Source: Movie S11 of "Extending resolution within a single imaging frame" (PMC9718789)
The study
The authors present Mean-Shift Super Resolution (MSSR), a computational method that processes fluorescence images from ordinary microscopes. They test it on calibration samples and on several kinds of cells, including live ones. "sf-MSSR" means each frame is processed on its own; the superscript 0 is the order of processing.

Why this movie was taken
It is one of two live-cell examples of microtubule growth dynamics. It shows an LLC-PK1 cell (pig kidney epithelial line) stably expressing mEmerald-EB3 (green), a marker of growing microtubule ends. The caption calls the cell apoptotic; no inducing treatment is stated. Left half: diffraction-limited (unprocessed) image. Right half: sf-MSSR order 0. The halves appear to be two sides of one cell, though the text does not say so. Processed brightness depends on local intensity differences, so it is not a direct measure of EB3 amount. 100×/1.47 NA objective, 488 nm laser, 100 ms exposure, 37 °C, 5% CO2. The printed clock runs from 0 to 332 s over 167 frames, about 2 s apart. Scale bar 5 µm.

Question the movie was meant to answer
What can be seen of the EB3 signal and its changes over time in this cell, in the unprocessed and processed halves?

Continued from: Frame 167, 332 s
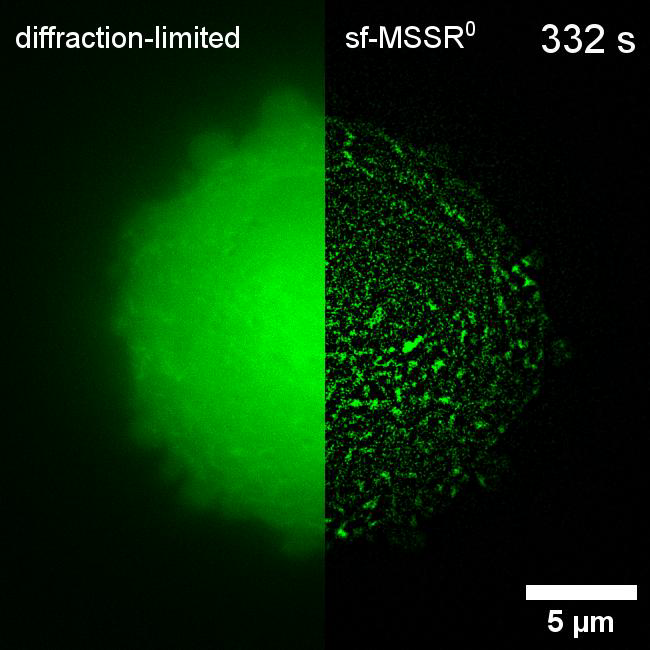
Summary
This kidney epithelial cell keeps growing microtubules while its surface blebs. EB3 binds the young lattice behind each growing plus end, so a dash that moves and then vanishes is best read as an end that grew, then paused, shrank or left focus. Dashes turn over from the first seconds to 332 s, mostly in the thinner periphery, and many line up along the curved margin. Their number falls by roughly a quarter in the upper and side periphery and shows no lasting fall in the lower; bleaching could explain the decline.

More than 20 new lobes rise at scattered sites within seconds, and many withdraw over tens of seconds, with clear examples at 96–100, 136–150, 168–176, 236–246 and 312–332 s. Most begin with EB3 haze or speckle; some soon contain dashes. Pressure-driven detachment of membrane, followed by recortication, is the probable cycle, though neither actin nor membrane was labelled.

The saturated centre recedes, probably through bleaching or redistribution of soluble EB3. The cell stays about 20 µm across and does not visibly fragment.

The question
The movie answers this partly. In the unprocessed half, cytosolic and out-of-focus EB3 hides most ends, but peripheral dashes and bleb outlines are visible (0, 246 and 332 s). In the processed half, separate dashes and their alignment along the margin stand out (82, 150 and 246 s), and successive frames show their turnover, so microtubules are still growing.

The halves appear to show different regions, so the same end cannot be compared directly. Processing leaves a false void in the saturated core at 0 s, may amplify speckle and edges, and brightens or dims whole frames, so dash brightness cannot be compared between times. Loss of growth over time and apoptosis itself are not established.

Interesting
Whether growing ends enter a bleb seems to depend on where it forms. Lobes on the side flank can hold dashes within about 6–15 s of bulging (88, 100 and 232 s), whereas several on the upper and upper side margin show no clear dash for about 40 s, with dashes often running parallel to their bases (104, 136 and 228 s). The direction in which ends already run, or the old cortex, may decide this. I am moderately confident of the pattern, less so of the cause. Imaging EB3 with actin and membrane markers, with and without ROCK inhibition, would test it.

Moving ends advance at about 0.1 µm/s, close to the roughly 0.12 µm/s measured the same way in spread cells of this line in the companion movie, though slower than in HT1080 cells (PMC8606533). A marked slowing is therefore not supported, although more marks here seem to stay in place. Three-dimensional tracking, with a caspase reporter, would test this.

An EB3 patch near the centre holds its place from about 116 to 332 s while dashes around it turn over. One comet leaves its vicinity at 172 s and travels about 1.6 µm by 190 s, and a centrosome in the companion movie looks similar, a fixed focus with comets streaming from it. A centrosome is therefore plausible, but no steady outward stream is clear here, and a cluster or processing at the once-saturated edge remains possible. A centrosome marker, unsaturated imaging and photobleaching recovery would distinguish these.

